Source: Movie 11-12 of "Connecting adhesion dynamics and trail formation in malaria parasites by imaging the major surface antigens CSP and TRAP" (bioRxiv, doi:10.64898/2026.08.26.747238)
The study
The authors image fluorescently tagged surface proteins of Plasmodium berghei sporozoites gliding on glass, to study substrate adhesion and the trails of surface protein left behind them.

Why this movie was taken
It belongs to the experiments using TLCK, a serine-protease inhibitor used here to block rhomboid cleavage of the adhesin TRAP. Salivary gland sporozoites carry an extra, GFP-tagged copy of CSP, the abundant GPI-anchored surface protein, and are treated with 100 µM TLCK. Orbital ring TIRF microscopy excites mainly GFP close to the glass. Contrast appears inverted (dark = more GFP). Two panels, apparently Movies 11 and 12, show separate sporozoites; the legend gives TLCK for the figure, with no labels in the panels and no untreated control mentioned. The right panel is black by the last frame. The clock appears to be min:s, 00:00 to 04:09, about 1 s per frame (the methods state 0.5 s for CSP-GFP). Scale bar 5 µm.

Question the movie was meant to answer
When the protease inhibitor is present, how do the sporozoites move, and what happens to CSP-GFP on the substrate?

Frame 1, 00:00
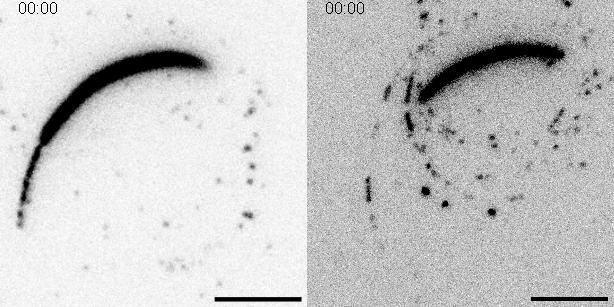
Each crescent is a single *Plasmodium berghei* sporozoite, the stage the mosquito injects into skin, coated in GFP-tagged CSP that is held in the outer membrane by a GPI anchor. From other work, sporozoites glide without changing shape. Actin and myosin beneath the plasma membrane drive adhesins such as TRAP rearward, and because TRAP grips the substrate, the cell moves forward, usually in circles set by its curvature. Adhesions must then release at the rear, where rhomboid cleavage of TRAP is thought to help, and CSP is shed onto the substrate as a trail. TLCK, which blocks TRAP cleavage in sporozoites at 100 µM (PMC3406075), tests whether release, movement and CSP deposition change.

Both sporozoites lie along the glass, with CSP-GFP signal over nearly their whole length of about 11 µm. The left one has a thin, beaded strand of CSP about 5 µm long running from one end and continuing the body's curve. This is probably a fresh trail or membrane tether marking the rear. Scattered CSP spots across from it may remain from an earlier circuit. The right one is surrounded by spots and short streaks, some along curved paths, suggesting earlier deposition by it or by others. One frame cannot show whether either cell is moving, or that TLCK caused these deposits.

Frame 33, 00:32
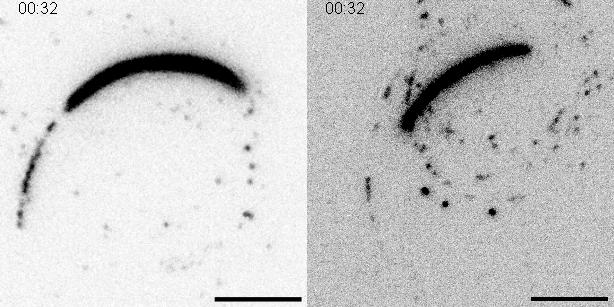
Both sporozoites are gliding, but very slowly. Each advances about 2–2.5 µm along its curve in 32 s, under 0.1 µm/s on average, whereas untreated sporozoites typically glide on glass at 1–2 µm/s (PMC12884444). The motor is therefore probably still pulling, with adhesions that let go slowly, as expected if TLCK hinders TRAP cleavage; sporozoites with a mutated TRAP cleavage site also glide slowly and stick at the rear (PMC3406075). Without a control here, other effects of TLCK remain possible.

The left cell confirms that its strand marks the rear: the opposite end leads. Between 00:26 and 00:32 the rear speeds up and moves over 1 µm. Its tail is drawn into a narrow neck that breaks at about 00:29, leaving a short piece on the glass and a gap. The strand behaves like a tether pinned only in places. Near 00:10 its dense part recoils from the far beads, bunches up, and stretches out again by 00:14, while those beads stay put. It also loses roughly a quarter of its CSP signal as settled spots hardly fade, so material is probably leaving the glass.

The right cell overruns an older CSP streak with its leading end, moving fastest in the first 15 s. It leaves no comparable strand, so CSP deposition differs between these cells.

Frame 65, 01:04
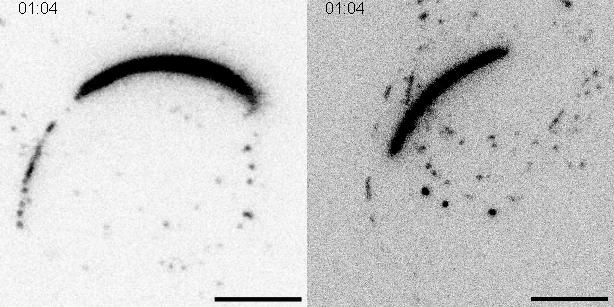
Both sporozoites keep gliding far below normal speed, but they slow in different ways. The left cell's release just before 00:32 brings no sustained run: its rear moves about 1 µm further, mostly before 00:48, then nearly stops. Losing the attachment to the CSP strand was therefore not enough to restore gliding, so adhesions elsewhere under the body probably still hold it. Its leading tip turns faint and hazy soon after the release and reaches the older CSP spots, probably because it is tilting slightly off the glass and out of the TIRF field.

The right cell advances 1.5–2 µm, about 0.05 µm/s. Its front and rear both move steadily and quicken together toward the end, so grip seems to ease along the whole body.

Neither rear leaves a new continuous strand on the glass it vacates, so slow movement here does not by itself produce heavy CSP deposition. The left strand keeps its position but loses about another quarter of its signal and grows more beaded, while nearby settled spots fade by 10% or less. Bleaching therefore explains little of the loss. A membrane tether breaking into beads, with part of it released or lifted from the glass, would fit.

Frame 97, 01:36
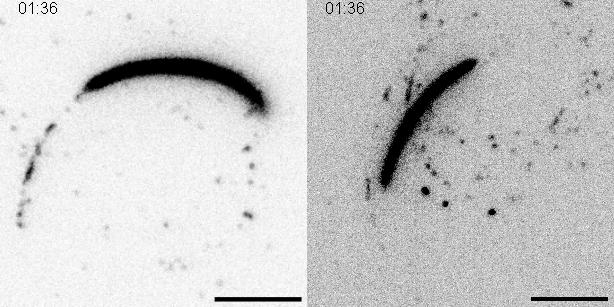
The right sporozoite keeps gliding, with both ends advancing about 2.2 µm along its curve (0.07 µm/s). Front and rear move nearly in step, so its adhesions are probably turning over at similar slow rates along the body. Its front draws alongside an older CSP streak without stopping. One faint CSP spot and a trace of line come into view just behind its rear from about 01:27, on glass the body had covered.

The left sporozoite holds almost still until about 01:15. Its front and rear then each advance by only 0.5–0.7 µm. The leading tip, hazy before, is darker and sharper, probably because it has settled back onto the glass, so renewed grip at the front may have allowed this small step.

As its rear moves, a short, faint CSP tail appears on or just above the vacated glass. It is far weaker than the old strand and probably a fresh deposit or a stretched membrane tether. CSP is therefore probably still left behind under TLCK by both cells, but only slightly. Deposits are not always permanent: one bead of the left cell's old strand vanishes within about two seconds near 01:08 without its neighbours gaining signal, so it probably came off the glass.

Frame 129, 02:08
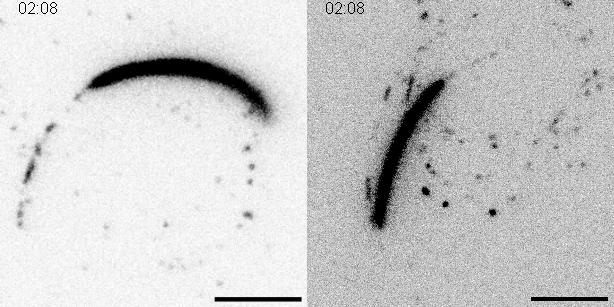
The right sporozoite now glides at an even pace, its front and rear both advancing about 2.5 µm along the curve (0.08 µm/s). With no stalls or jumps, adhesions are probably forming and releasing in balance along its body, so TLCK-treated parasites can glide continuously, though still far below typical speed. It passes alongside the older CSP streak near its front without pausing.

As its rear advances, the faint spot left earlier extends into a faint, beaded CSP line on the vacated glass, clearest from about 01:47. The line is far weaker than the body signal, so probably only a small part of the surface coat is shed.

The left sporozoite creeps only about 0.3 µm. Its leading tip stays fairly sharp at first and turns hazy again near 02:00, probably lifting slightly from the glass. Its short CSP tail lengthens slightly as the rear withdraws, while the far end stays put, fitting a glass-anchored deposit or tether. Its stall beside the right cell's steady glide suggests that release is variable rather than uniformly blocked.

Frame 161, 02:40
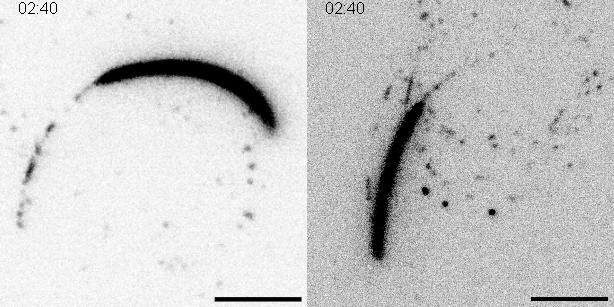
The left sporozoite resumes a slow creep as its front regains contact with the glass. Its hazy leading tip becomes darker and sharper by about 02:19. The front then gains about 1 µm over the whole interval, part of which may just be the tip re-entering the TIRF field, while the rear follows by only about 0.5 µm. This repeats the 01:36 pattern and strengthens the idea that weak front contact helps cause its stalls, so slow rear release is probably not the only limit.

The right sporozoite moves about 2 µm (0.06–0.07 µm/s) without stopping, slower until about 02:24 and then faster, suggesting modest fluctuations in adhesion turnover.

Both rears keep laying down CSP. The left tail lengthens to about 1.7 µm with its far end fixed, and the right cell exposes a clearer beaded line on newly vacated glass. The beads stay where they appear, favouring substrate-bound deposits over a dragged tether. Shedding therefore continues under TLCK, in small amounts.

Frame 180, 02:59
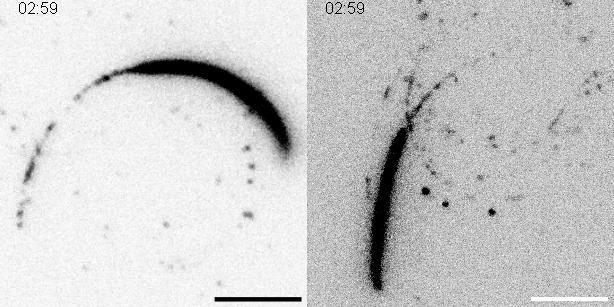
Both sporozoites speed up after about 02:50, and both rears leave more CSP than before. In the left cell the front creeps ahead while the rear holds nearly still. The rear then pulls free and slides nearly 2 µm (about 0.2 µm/s), leaving a tapering strand that is densest where the tail had been held. This suggests a resistant rear adhesion draws out CSP-bearing membrane as it yields, either as a tether or as a deposit. The tail now reaches about 3.5 µm with its far end still fixed.

The leading tip turns hazy again during this faster run, which weakens my earlier idea that poor front contact causes the stalls. Rear release looks the more likely limit here.

The right cell advances about 1.3–1.5 µm at both ends, its pace rising from about 0.06 to roughly 0.1 µm/s after 02:50. Its strand becomes denser, with a kink beside the rear and a hooked far part. Some of it may therefore be a loose membrane tether, rather than wholly glass-bound CSP as I favoured before.

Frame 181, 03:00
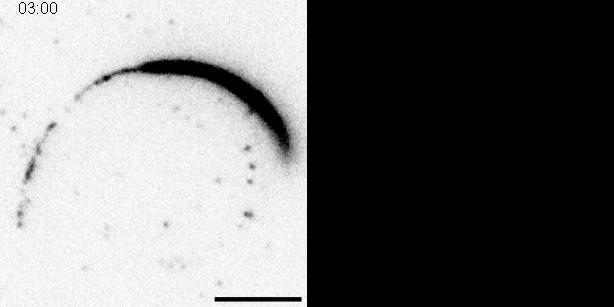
The left sporozoite's rear is still being pulled free, in the middle of the run that began near 02:50. The tail that had been drawn out to a taper is now retracting into a blunter end. The main body's rear moves only about 0.1–0.5 µm in this second, depending on where along the taper the body is taken to end, in keeping with the 0.2–0.3 µm/s of the seconds around it. Even while the rear yields, the cell stays several times slower than the 1–2 µm/s typical of untreated cells, so losing one rear hold does not restore full speed. Adhesions further forward, or a weakened motor, probably still limit it.

The front advances no more than about 0.2 µm, and its tip stays hazy. Because the body is stiff, some of the leading end has probably lifted out of the TIRF field.

The vacated glass carries a thin, continuous CSP strand, now nearly 4 µm long. Its older beads have not moved, so CSP is drawn out as the tail leaves and at least the older part is anchored.

The right recording has ended, so its black panel says nothing about that parasite's fate.

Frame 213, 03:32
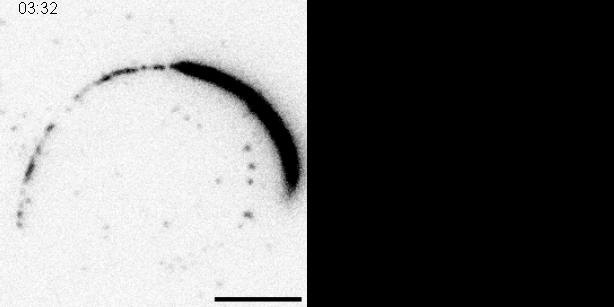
The left sporozoite is back in stop-and-go gliding, with its two ends moving out of step. It advances about 2.2 µm in all (0.07 µm/s). The faster run carries on until about 03:05, moving both ends about 1 µm. The front then pushes on to about 03:11 while the rear is held and tapers. Between about 03:16 and 03:21 the rear slips roughly 0.5 µm and becomes blunt, after which the cell only creeps.

The leading tip is darker and sharper by 03:11, yet progress slows soon after. Better front contact therefore does not sustain gliding, which fits slow rear release as the main brake, probably through slow TRAP turnover.

The CSP strand grows to nearly 6 µm by adding beads behind the tail, one of the densest where the rear was held. Parts that were continuous at 03:00 now show pale gaps between fixed beads, as expected if a drawn-out membrane tether collapses in place. Deposition may therefore follow rear holding more than distance travelled. The body also slides past a stationary CSP spot on its concave side without visibly dragging it.

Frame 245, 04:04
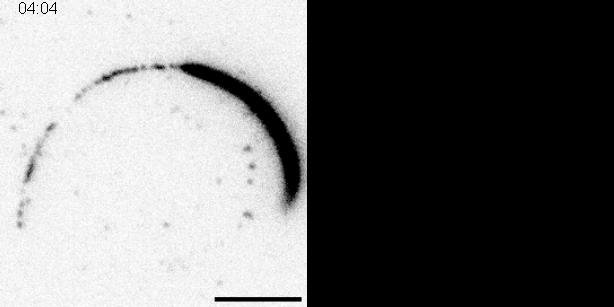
The left sporozoite has almost stalled again while still gripping the glass. Both ends advance only about 0.5 µm in 32 s, under 0.02 µm/s and several times slower than in the previous interval. The rear's movement is spread evenly over the interval, as a slow creep with no holds and slips, so adhesions are probably yielding a little at a time. The front gains slightly, and its tip contact looks steady.

The body remains close to the glass along nearly its whole length, so neither detachment nor a lifting tip explains the stall. More likely, adhesions under the body are releasing too slowly for the motor to move it, although reduced motor force would look similar.

The rear exposes just one small, faint CSP bead, and older beads stay in place. This weakens my suggestion that deposition tracks rear holding more than distance, since a long hold has left little visible CSP, though any held beneath the tail would be hidden by the body's own signal.

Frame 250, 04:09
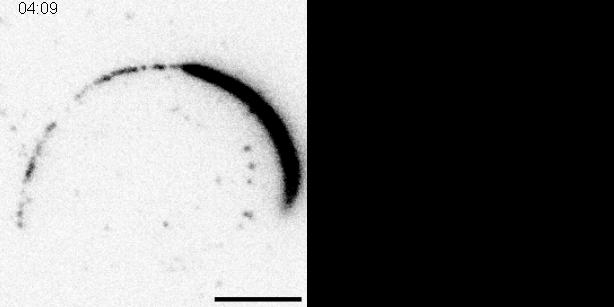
The left sporozoite ends the recording stalled but still held to the glass. Over these 5 s neither end moves by more than the fluctuation at its edges, the body stays bright along almost its whole length, and the trail, now about 6–6.5 µm behind the rear, gains no new beads. The interval is too short to tell a lasting arrest from another of this cell's pauses.

Across the movie, both parasites could glide under TLCK, but mostly below 0.1 µm/s, and the left one moved in holds and slips. That pattern fits a working motor limited by slow adhesion release, probably from reduced TRAP cleavage, although TLCK inhibits other proteases too and there is no control here. CSP was still left on the glass in fixed beads. Because CSP is GPI-anchored, its shedding probably does not depend directly on rhomboid cleavage, but these frames cannot separate shed protein from torn membrane.

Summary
Both sporozoites glided along their own curvature throughout, so their actin-myosin motor was probably still pulling on adhesins that grip the glass. Movement was very slow compared with the 1–2 µm/s typical of untreated sporozoites (PMC12884444). The left cell covered about 10 µm in 249 s (roughly 0.04 µm/s), the right about 11 µm by 02:59 (roughly 0.06 µm/s).

The left cell moved in holds and runs. Its rear broke away from a CSP strand near 00:29, nearly stalled before 01:15 and again up to about 02:08, ran at about 0.2 µm/s from 02:50 to 03:05, then crept below 0.02 µm/s after 03:32. It was still on the glass at 04:09. The right cell moved more evenly and sped up after 02:50, before its recording ended around 03:00.

CSP appeared behind the left rear by 01:36 and, faintly, behind the right from about 01:27. These trails grew as the rears advanced, and most beads stayed fixed. The left cell's first strand recoiled and re-extended near 00:10, lost about half its signal by 01:04 while settled spots faded little, and shed a bead near 01:08. It was therefore pinned only in places, more like a membrane tether than a fully bound film.

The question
Partly answered. With TLCK present, these sporozoites glide slowly, one in a stop-and-go manner, and still leave CSP-GFP on the substrate as thin, beaded trails. Frames 00:00, 01:36 and 02:40 show slow progress in both cells. Frames 02:40, 03:32 and 04:09 show the trail lengthening and persisting, then near-arrest in the left cell.

The slow, halting glide resembles that of sporozoites with a mutated TRAP cleavage site, which stick at the rear and average about 0.5 µm/s against 2 µm/s in controls (PMC3406075). In the same study's Movies 1–3, which name no inhibitor, one CSP-GFP sporozoite circles at about 1 µm/s, and another draws out a thin tail that breaks into beads. Such tails are therefore probably not peculiar to TLCK. A third barely progresses, so speed varies without it.

This movie alone cannot show that TLCK caused the slowing or changed the amount of CSP shed, because it has no paired control and only two cells. TRAP and its cleavage are not visible, so slow adhesion release is an inference. The recoil favours CSP-bearing membrane for at least one strand, but no membrane marker confirms it.

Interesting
1. The left cell's trail has a lasting gap where the rear broke free near 00:29, yet the run near 03:00 left a strand without such a gap, although the rear moved at about 0.2 µm/s both times. CSP transfer may depend on how a rear attachment fails, by snapping or by stretching, more than on speed. Moderately sure of the gap, unsure of the cause. Test: image CSP with a membrane dye and traction forces, or examine trails by electron microscopy.

2. The left cell's two ends often moved out of step, and its leading tip blurred repeatedly, including after the 00:29 break and during the 02:50–03:05 run. Adhesions may turn over separately at front and rear, with the stiff body tilting. Moderately sure. Test: combine TIRF with reflection interference microscopy and tagged TRAP.

3. The left cell's front passed outside a line of older CSP spots instead of retracing them. If this cell made them, its circle has widened or shifted, perhaps because grip changed. Low confidence, since their origin is unknown. Test: record from before TLCK addition and fit path curvature over several circuits.

